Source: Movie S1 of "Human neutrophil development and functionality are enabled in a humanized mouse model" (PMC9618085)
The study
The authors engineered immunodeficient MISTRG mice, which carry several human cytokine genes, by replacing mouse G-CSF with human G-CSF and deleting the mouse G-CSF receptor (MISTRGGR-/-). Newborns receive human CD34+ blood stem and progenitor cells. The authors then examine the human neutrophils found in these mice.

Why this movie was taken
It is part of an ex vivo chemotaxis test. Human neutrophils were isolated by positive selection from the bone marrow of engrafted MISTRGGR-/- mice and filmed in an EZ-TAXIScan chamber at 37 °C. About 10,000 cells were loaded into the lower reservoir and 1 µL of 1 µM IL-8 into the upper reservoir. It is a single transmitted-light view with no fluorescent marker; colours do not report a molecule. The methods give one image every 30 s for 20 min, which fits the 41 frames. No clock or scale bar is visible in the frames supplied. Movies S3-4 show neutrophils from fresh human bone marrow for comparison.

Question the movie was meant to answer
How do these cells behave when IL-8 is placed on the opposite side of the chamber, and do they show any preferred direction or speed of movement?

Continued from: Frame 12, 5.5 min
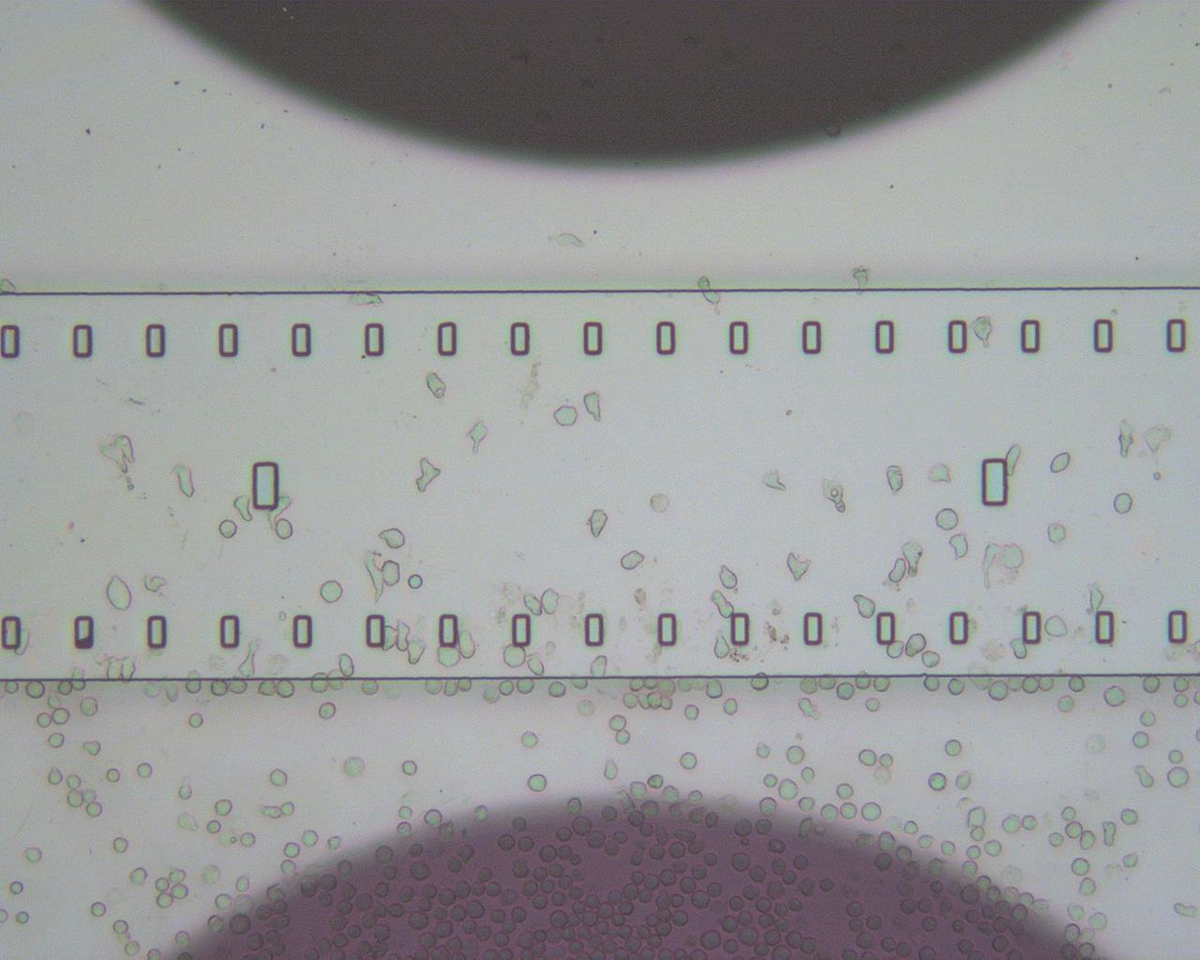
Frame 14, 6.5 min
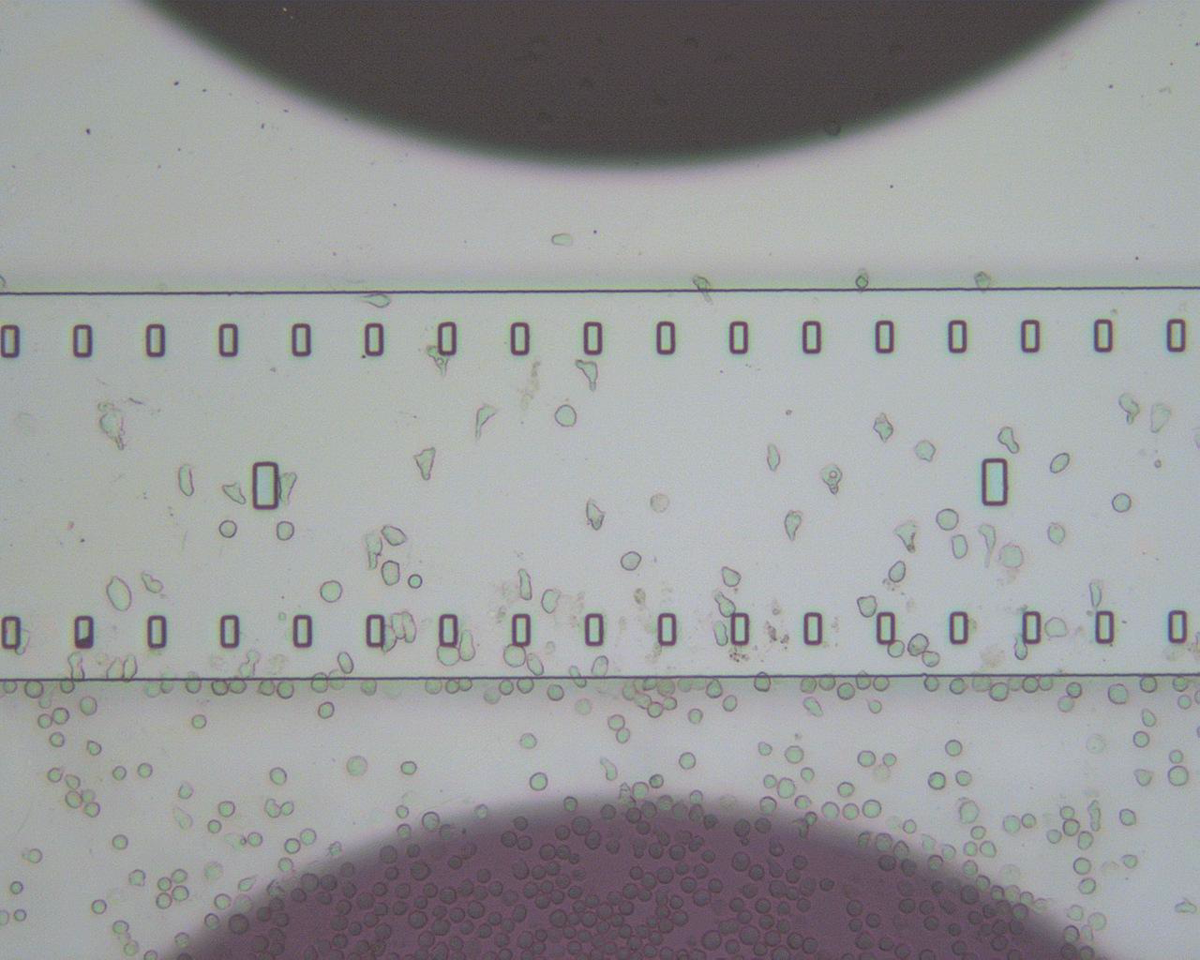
The crawling neutrophils still climb toward IL-8, but those reaching the end of the terrace stop advancing. One cell near the far posts gains about two diameters, tapering behind its front, and crosses the border. Nearby, a cell already across draws in its tail, rounds up and stays put. The pinched cell pulls most of its body over the border, yet a thin tail still trails behind it. The farthest cell also shortens without progress. Arrivals therefore lose polarity, possibly because the gradient flattens there, IL-8 nears receptor saturation, or the deeper chamber gives less contact for traction.

Behind them, several mid-terrace cells gain one to two diameters, and one reaches the far posts. Another swings sideways, then realigns with little net gain, so steering costs time. The cell held beside the mid-terrace post clears its upper end, again showing that walls delay rather than cancel the response. Irregular cells continue to enter at the loading edge, while most round cells remain still.

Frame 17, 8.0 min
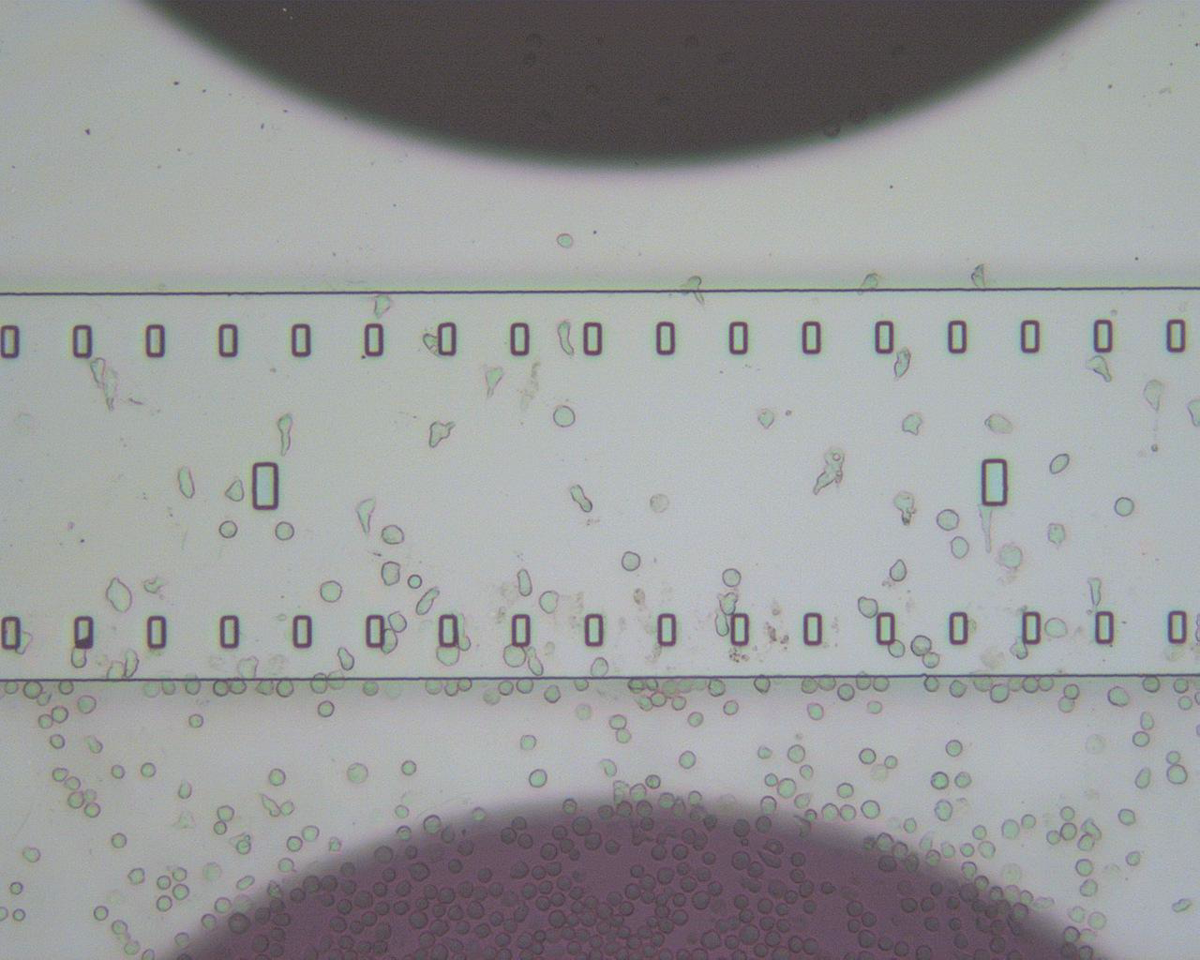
The polarised neutrophils still climb toward IL-8, but their pace is becoming less even. The fastest moves about three cell diameters in 90 s to the far posts, keeping the leaders' speed; several others gain one and a half to two and a half, including one that finally clears the left mid-terrace post. The long-tailed cell once held near the loading side has reached the right mid-terrace post, still drawn out behind, so its rear was slowed rather than permanently stuck. One near the right edge pays out a thread-like tail ending in a small dense spot; the spot is towed forward, but more slowly than the cell, so sluggish rear retraction remains a likely brake.

One cell crawls about two diameters, then runs into a slow, tailed cell carrying a round body and stays pressed to it. This is probably a chance collision or adhesion; a locally released attractant such as LTB4 cannot be excluded.

The border cells still make no headway, and the farthest rounds up, supporting loss of polarity beyond the terrace. Few new cells visibly enter, and round cells stay put.

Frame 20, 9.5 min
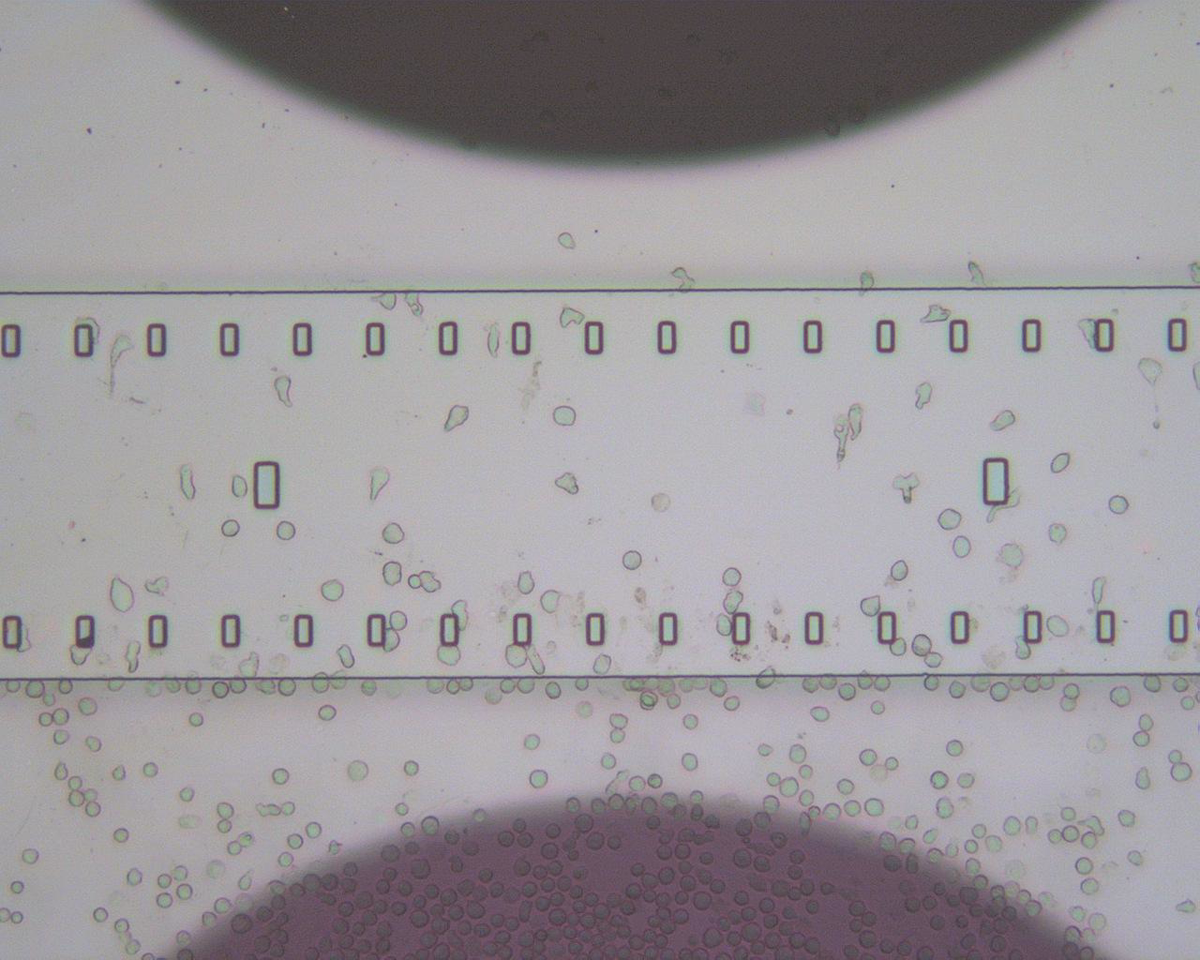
The neutrophils still climb toward IL-8, but fronts turn aside as they near the terrace's end. Several mid- and far-terrace cells gain one to two diameters. One passes the far posts, then flattens and slides parallel to the border; another rounds up beside a post before spreading a new fan-like front. Cells at the border change shape with little progress, again suggesting a weaker directional cue or poorer traction.

The collision pair stretches forward together, then the faster cell slides ahead while the tailed cell keeps its round body. That favours chance contact over lasting adhesion or strong attraction.

The dense spot on the thread-like tail near the right edge follows its cell by about another diameter, so the rear is dragged along rather than left behind.

A crawler in the far half of the terrace fades to a faint ghost within 90 s. It keeps creeping nearly a diameter toward IL-8 as it fades, so it has probably flattened or left the focal plane; lysis is less likely. Most round cells remain still.

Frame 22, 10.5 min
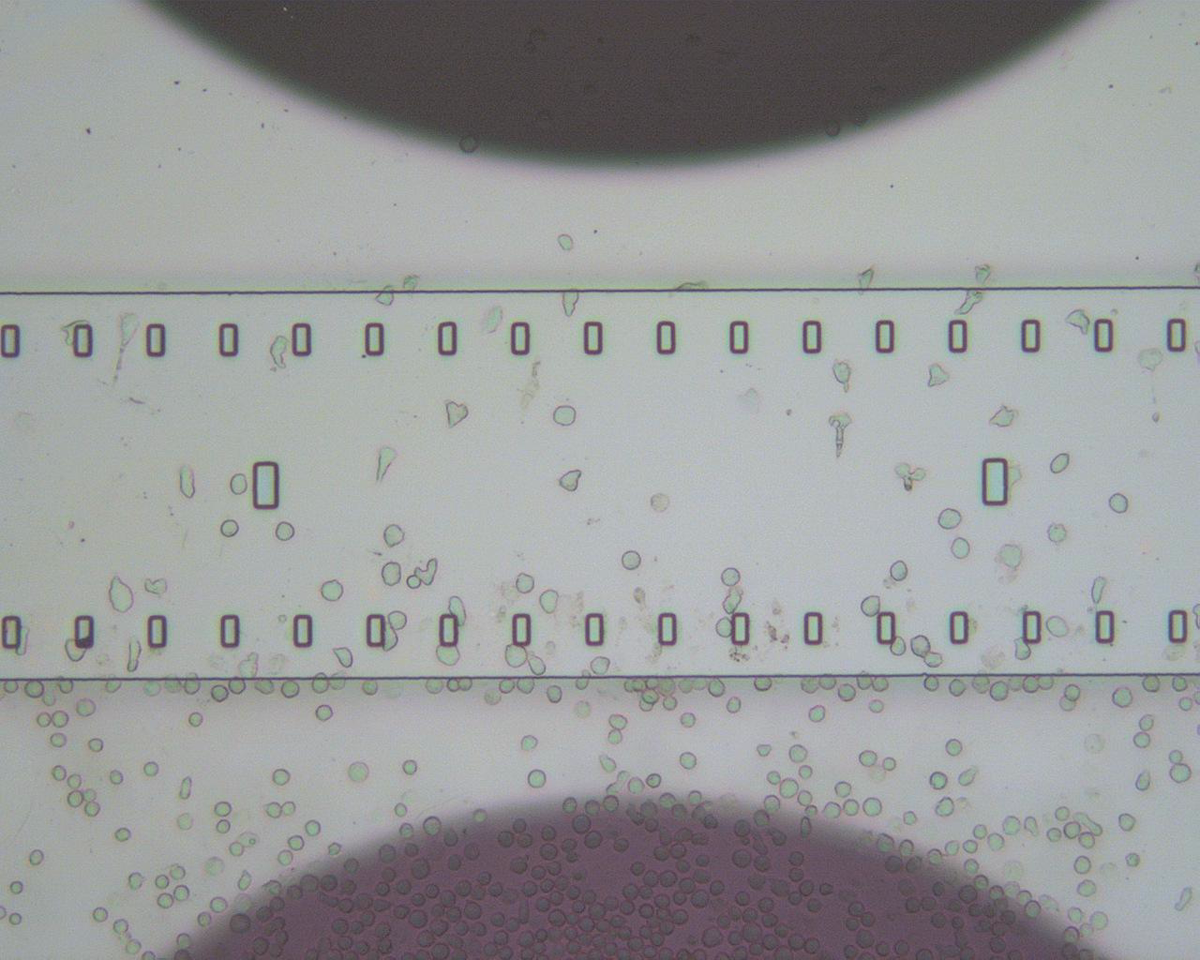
The crawling neutrophils that read the gradient are still climbing, and cells whose fronts had turned aside now steer back toward IL-8. Near the end of the terrace, the cell sliding along the border first flattens broadside, then swings its long axis up-gradient and reaches the border. Another re-extends toward it, and a third crosses, so diversion there is often temporary.

The faster collision partner pulls about two diameters clear, while the tailed cell barely moves, which further weakens lasting adhesion or attraction between them. Another cell gains nearly two diameters to the far posts. A neighbour keeps two spreading lobes at its front and makes little headway, probably because rival actin fronts pull apart rather than one winning.

Beyond the border, one cell drops back and flattens along it, again suggesting a weaker cue or poorer footing there. Near the loading side a cell lengthens, but most round cells stay still.

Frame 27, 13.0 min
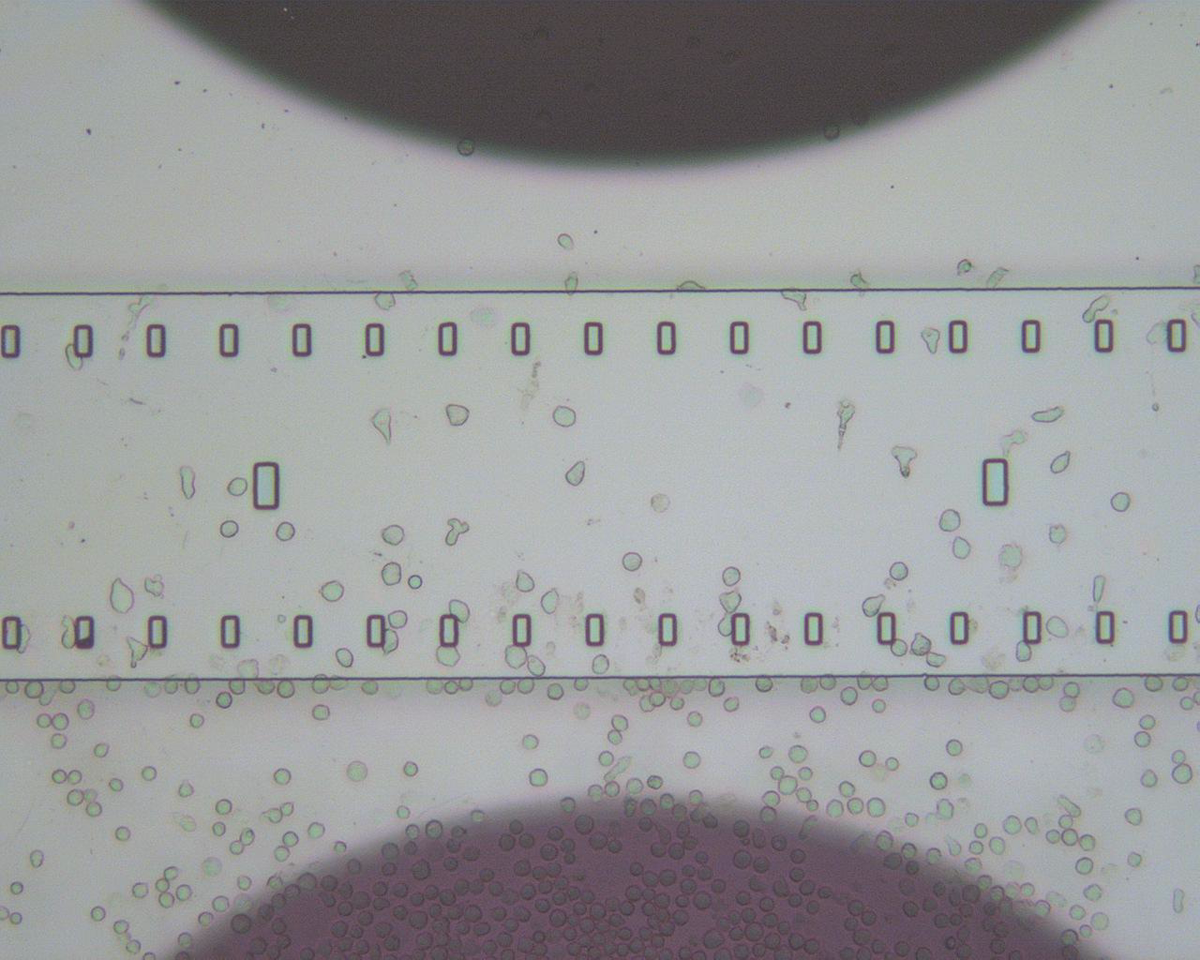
The remaining crawlers still go toward IL-8, but the population is slowing. The faster collision partner moves furthest, flattening sideways, rounding a far post, then reaching the border: about three to four diameters in 2.5 min. Several others gain only one and a half to two, below the leaders' 1.5-2 per minute. Probably the fastest cells have already left the terrace; receptor desensitisation or a flattening gradient could add to this.

Steering still decides progress. The two-lobed cell resolves into one broad front facing IL-8, consistent with one actin front outcompeting the other, yet it advances by under a diameter, its dense body still at the rear. The formerly long-tailed cell works its way round the right mid-terrace post and comes clear of its upper end. Above that post, another cell stretches across the gradient and slides about two diameters sideways with no net climb.

Two cells cross the far border, but neither then travels far. Toward the loading side, an irregular cell that had crawled up against a round neighbour finally slips past it and gains about two diameters, so contact with other cells, like the posts, delays the response rather than ending it. I see little new entry, and most round cells stay put.

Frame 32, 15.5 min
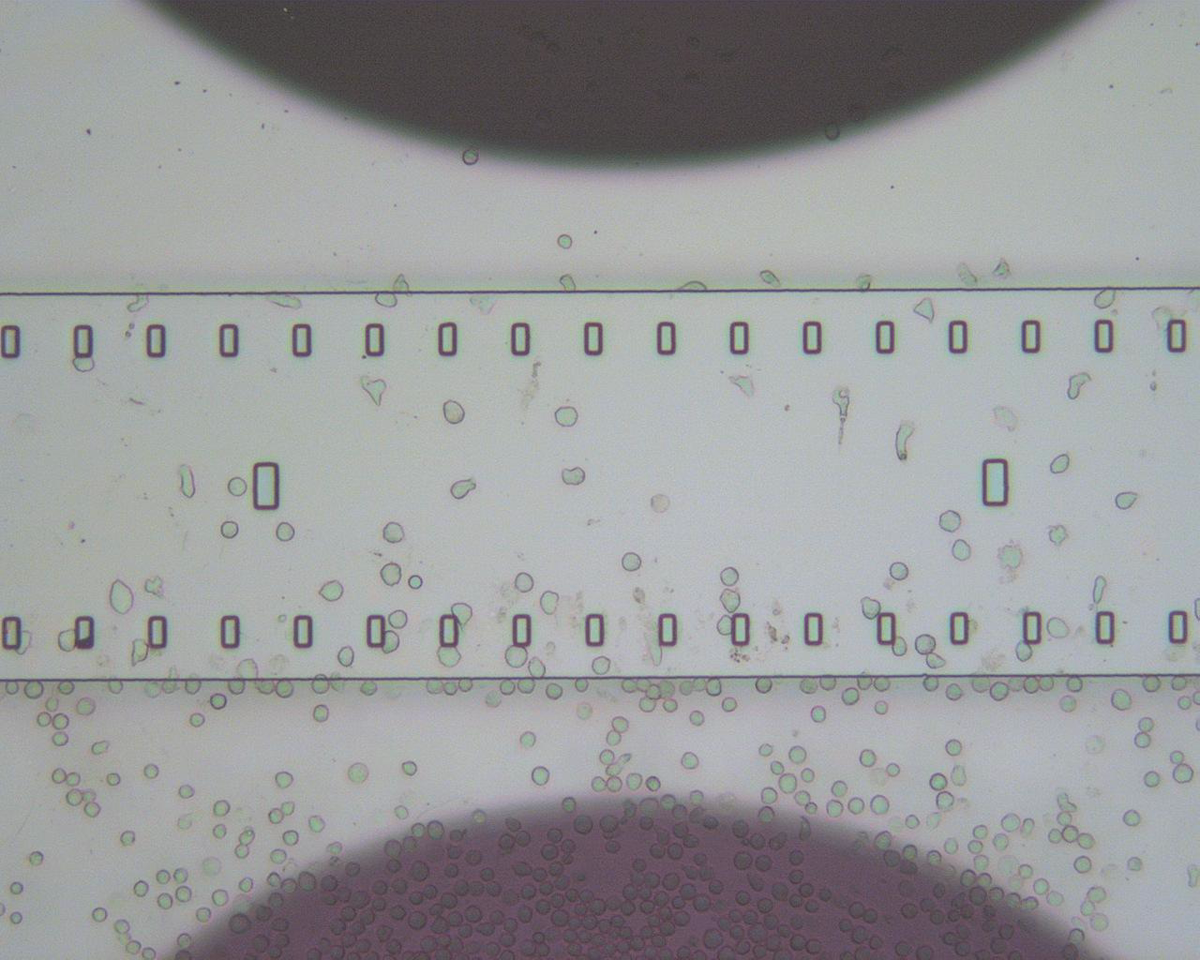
The few neutrophils still crawling keep an IL-8 bias, but gain only about one and a half to two diameters in 2.5 min, or stop. A lobed mid-terrace cell makes one of the larger advances. The cell lying broadside above the right mid-terrace post swings up-gradient and then advances, so it can still sense direction.

Front competition recurs: the cell with the dense rear splits its front again before extending one lobe, gaining less than a diameter. Its earlier resolution was therefore temporary.

At the far border, one cell crosses within about a minute and then stalls; another reaches the border but rounds up without crossing, again suggesting a weak cue or poor traction there. Several faint ghosts near the far posts shift slightly and regain sharp, angular outlines, so these are flattened or out-of-focus living cells rather than lysed ones. The cell that had just rounded the right mid-terrace post fades in the same way.

Near the loading edge, most irregular cells barely move and one rounds up. Yet in the last minute a pale, elongated cell squeezes across the edge and reaches the near posts, so the gradient can still recruit a cell. Entry has become rare, perhaps because most responsive cells near the edge have gone or become desensitised, or because the gradient is decaying.

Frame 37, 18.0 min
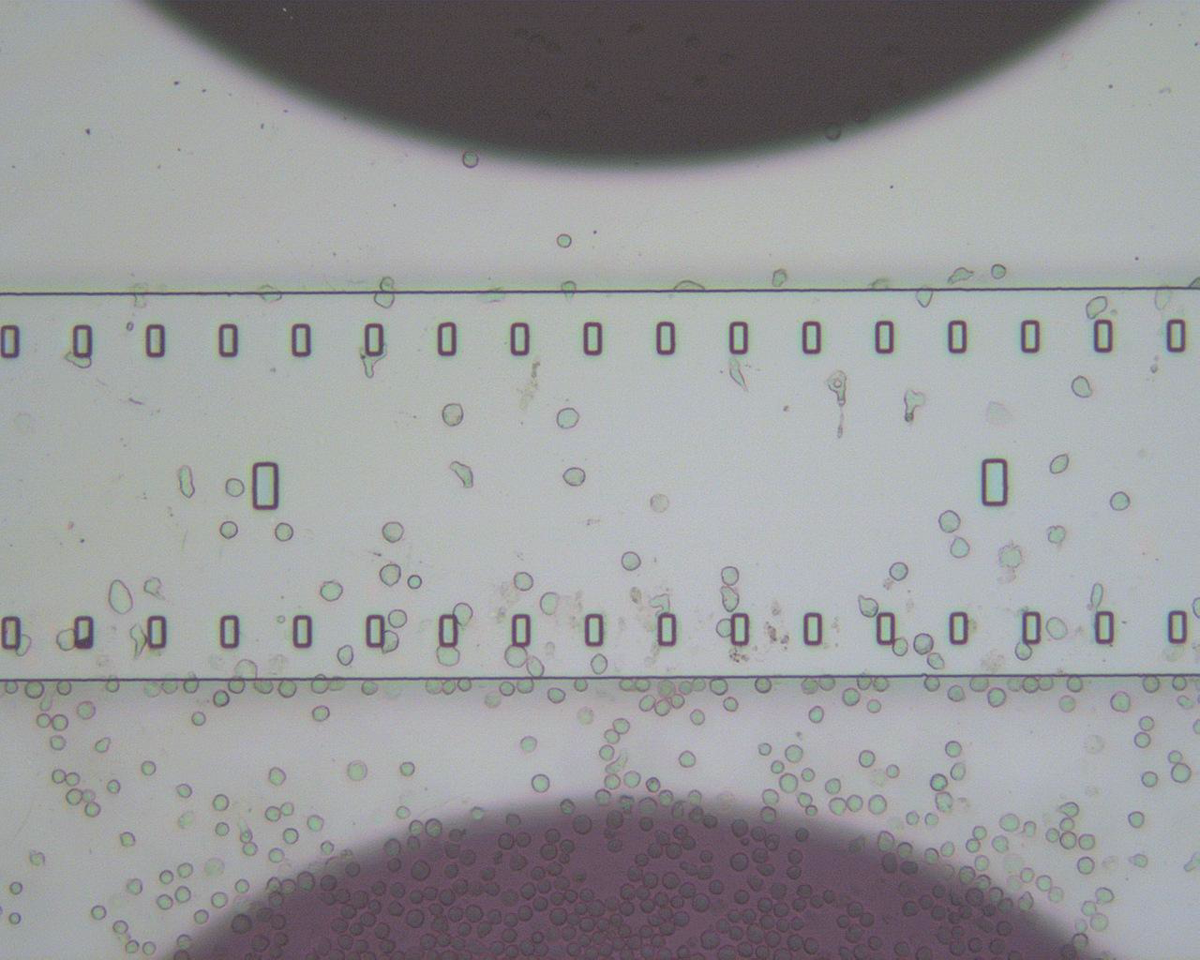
The gradient response is now reduced to a few neutrophils that still climb toward IL-8, slowly. The newest entrant is the quickest: it squeezes past a near post and gains about two diameters, then forks its front just above it. Another cell gains a little over one diameter and arrives at a far post. On the right, the dense-rear cell gains about one and a half in 2.5 min, changing from a slender body to a broad front with a narrow rear before the front begins to fork again, so front-rear polarity persists at lower speed. The slow cell carrying the round body gains less than a diameter, still towing its thin tail.

Elsewhere, polarity turns or fades. The lobed mid-terrace cell stretches sideways, then swings partly up-gradient for little net gain. Two cells on the right of the terrace, and some beyond the border, round up; one cell at the border slips back slightly. Waning Rac-driven protrusion through desensitisation, or a flattening gradient, would both fit.

The late entrant shows that a cell recruited now can still move, so general loss of the cue cannot explain every stall. The persistently round terrace and reservoir cells still hold their places, suggesting a lasting unresponsive or immature fraction.

